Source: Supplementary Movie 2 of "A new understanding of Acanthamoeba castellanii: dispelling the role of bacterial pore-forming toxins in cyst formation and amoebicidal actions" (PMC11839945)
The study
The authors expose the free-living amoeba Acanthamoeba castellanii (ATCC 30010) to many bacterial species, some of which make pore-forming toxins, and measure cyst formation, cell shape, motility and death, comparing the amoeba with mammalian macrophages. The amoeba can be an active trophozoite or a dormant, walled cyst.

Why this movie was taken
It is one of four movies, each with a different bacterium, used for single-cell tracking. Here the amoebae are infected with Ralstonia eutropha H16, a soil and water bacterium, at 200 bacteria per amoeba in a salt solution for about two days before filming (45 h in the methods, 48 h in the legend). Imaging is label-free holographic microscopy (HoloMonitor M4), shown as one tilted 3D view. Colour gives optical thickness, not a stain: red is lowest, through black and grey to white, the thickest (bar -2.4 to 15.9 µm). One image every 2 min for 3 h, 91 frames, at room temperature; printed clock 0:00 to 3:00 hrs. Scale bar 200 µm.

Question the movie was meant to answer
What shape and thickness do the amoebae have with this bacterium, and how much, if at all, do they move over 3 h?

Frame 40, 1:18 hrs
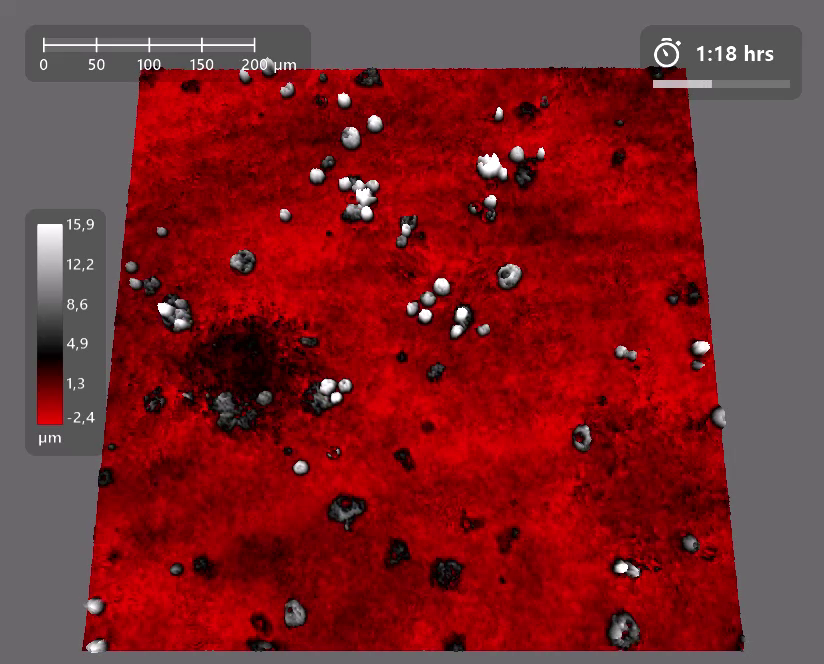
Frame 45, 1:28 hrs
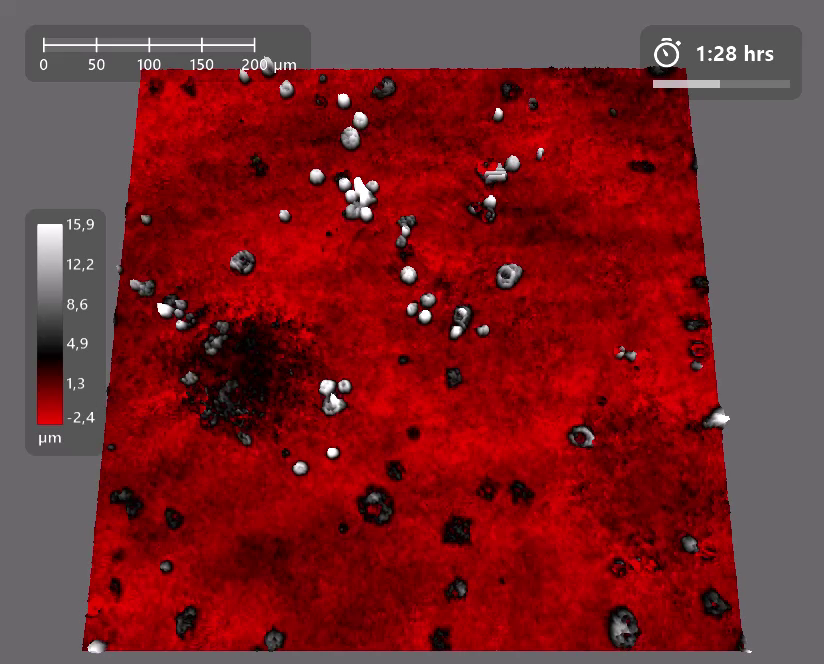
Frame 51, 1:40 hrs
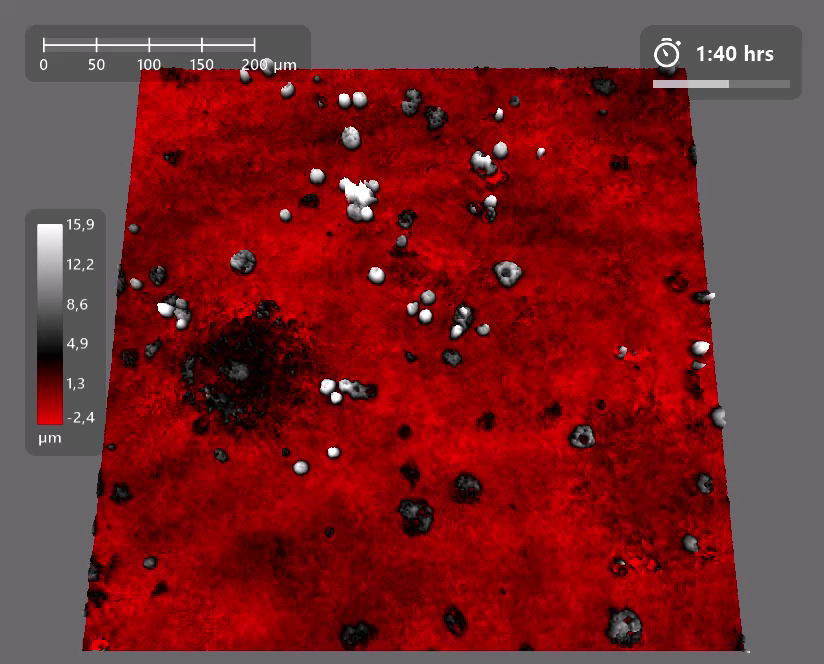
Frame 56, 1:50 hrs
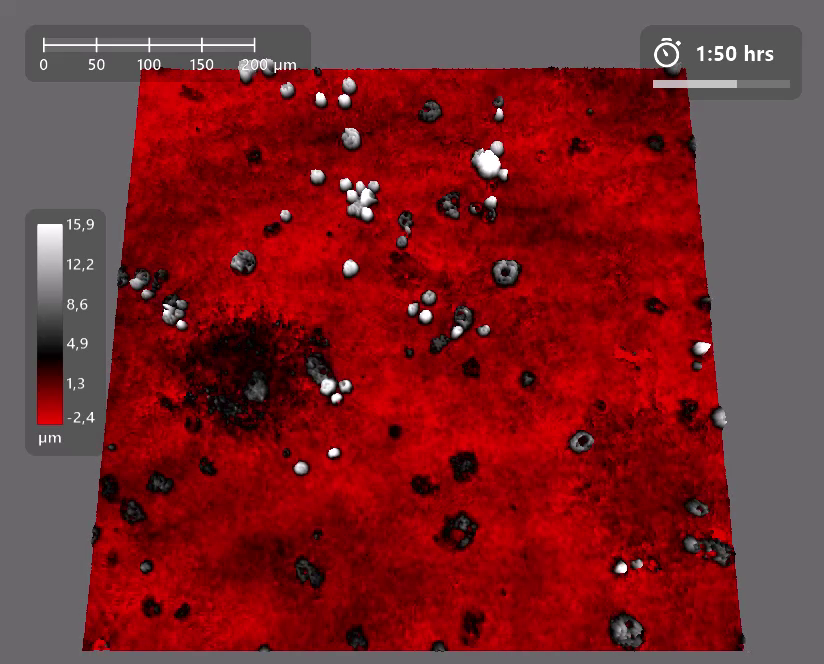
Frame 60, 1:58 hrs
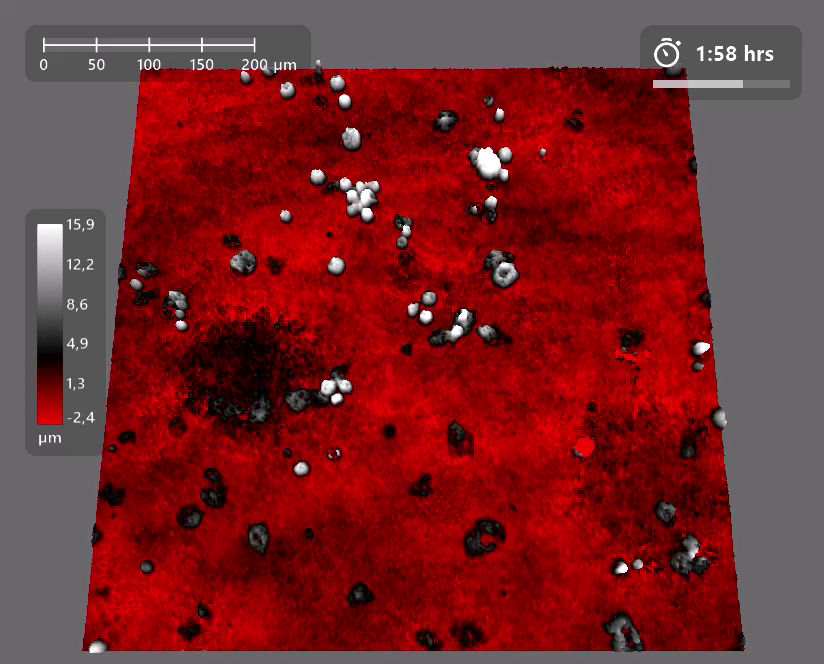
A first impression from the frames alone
One trophozoite appears to make a nearly full circuit of the motionless trio. Seen: a trophozoite lies on the trio's outer flank until about 1:16. It moves to the front by 1:28, lies off the opposite side at 1:40-1:42, passes the far side by about 1:46-1:48 and is back near its starting flank at 1:50-1:58. That is one rotation in a single sense in about 40 min, while all three compact cells stay put. From 2:48 to 3:00 a later visitor also slides from the front to a side in the same sense. At 2:34-2:38, however, two visitors move round opposite sides, so handedness is not established. Earlier notes describe the pieces but not the circuit. Inference: the amoeba may be held by adhesion or curvature guidance to a convex obstacle, or it may be searching a surface it cannot ingest. Chance reorientation is also possible.

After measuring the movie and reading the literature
One amoeba circles a resting cyst-like trio
One crawling amoeba stayed against three motionless, cyst-like cells for almost two hours and in the last 46 minutes crept once all the way round them before leaving, the only full circuit among 187 contacts counted in four films, so it may still be chance.

Untested first: no inert obstacle, killed cyst or adhesion block exists in these data, so why the amoeba circled cannot be settled. What is seen is one event: 1 of 187 contacts scored in four films, and 0 of 3 other movies.

The event is real. At every two-minute frame the same grey cell lies against the left of three compact, motionless cells from the first image. For 70 minutes it only rocks there, between 144 and 190 degrees. From 1:10 to 1:56 it passes below, right, above and back to the left, touching throughout: 368 degrees with no backward step. Fifteen choices of threshold and mask give 368 to 372 degrees. It then leaves. The first reader was right about the circuit, which is complete and follows a long stay. There is no handedness: the next visitor goes the other way and two later ones take opposite sides.

Its pace resembles free crawling. Plain bumping is unlikely: free tracks replayed round a hard disc wind 340 degrees in at most 0.025% of visits and stay as long in at most 2.7%. So the cell was probably held at the trio in some way; that is inference. Whether the turn was guided by the edge or was luck is open. Replaying free steps, held at the rim, over all 187 observed visits produces at least one full turn in 1.3-5.3% of runs, or 10.0-10.7% when only fast cells are used. As the event was picked after viewing, this only mildly favours guidance. Much heading rotation is also ordinary in free cells.

Other results count against a wider claim. Without the first visitor, occupancy beside the trio no longer clearly exceeds open floor (rank 0.947). A larger cluster and some single compact cells were hardly visited. Most contacts gave short arcs; only 4 of 187 reached 180 degrees, and the second largest, 251 degrees, has doubtful identities. No cup or uptake supports feeding.

The source paper gives average motility and origin-centred tracks, stills and unrelated counts or toxin data; it does not report this. The nearest paper opened shows Dictyostelium sticking to and carrying beads. Acanthamoeba tracking and aggregation papers do not describe a circuit in the passages read. What is left as new is one timed circuit by one cell: clear, modest, and in need of beads and repeats.

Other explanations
1. Lucky one-way run while held at the rim: about 35%. Per long visit 0.07-0.57%; across all visits 1.3-10.7%. Also for: 32-56% of free windows accumulate 340 deg of heading rotation in 23 steps (jitter-inflated), so much turning is ordinary. Against: 23 steps without a reversal, while 17% of free turns in this movie exceed 90 deg.
2. Plain steric sliding with no hold: about 8%. For: most scored contacts are short (median 6 frames in this movie) with small arcs. Against: dwell and winding nulls, which assume a round obstacle and no wall-induced reorientation.
3. Active search or attempted ingestion of the trio: about 6%. For: the cell presses on each lobe in turn and looks thicker at f43-47 and f52-53. Against: no cup, uptake or lobe displacement seen.
4. Identity swap, tilt or display artefact: about 1%. For: two cells present at f57-60. Against: frame continuity, threshold tests, static lobes.
5. Fixed handedness: rejected; visitors go both ways.

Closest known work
Nearest opened: PMC6364505 (passage opened), Dictyostelium meeting beads; 24 of 44 collisions end with the bead attached and carried. Same: an amoeba sticking to a round body on contact. Different: the bead is moved by the cell; here the trio stays and the cell goes round it.
PMC8398851 (passages opened): Acanthamoeba tracking; cells go generally forward and do not 'stay in one place in a circular motion'. No contact with compact cells analysed in the passages read.
PMC9806144 (passages opened): Acanthamoeba, including ATCC 30010, aggregate and encyst on lenses; no perimeter travel in the passages read.
PMC6988830 (passages opened): virus-infected Acanthamoeba bunch and move with direction bias; no circling in the passages read.
PMC8167051 (abstract only): neutrophils deform to get around focal adhesions; no full circuit stated.
From memory only, not found by search: Dictyostelium held by micropillars; a lead, not a test.
Left as new: one timed, complete circuit by one Acanthamoeba around stationary compact cells. Only some passages were read and the search covers open papers, so absence in print is not shown.

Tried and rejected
Fixed handedness (visitors go both ways). Cell swap (continuous frames; threshold tests). General attraction to compact cells: occupancy varies, and the seven-cell cluster and some single cells are at or below null. Enrichment at this trio (rank 0.993 over the whole movie) is mostly the first cell; without it the rank is 0.947, so it is not used as support. Circuits in other movies: only arcs. Limits: the tracker breaks when cells merge, so it may miss circuits in crowded places and split long visits; some objects in the scan are dim or drifting rather than proven cysts; the nulls use centroid steps and round obstacles.

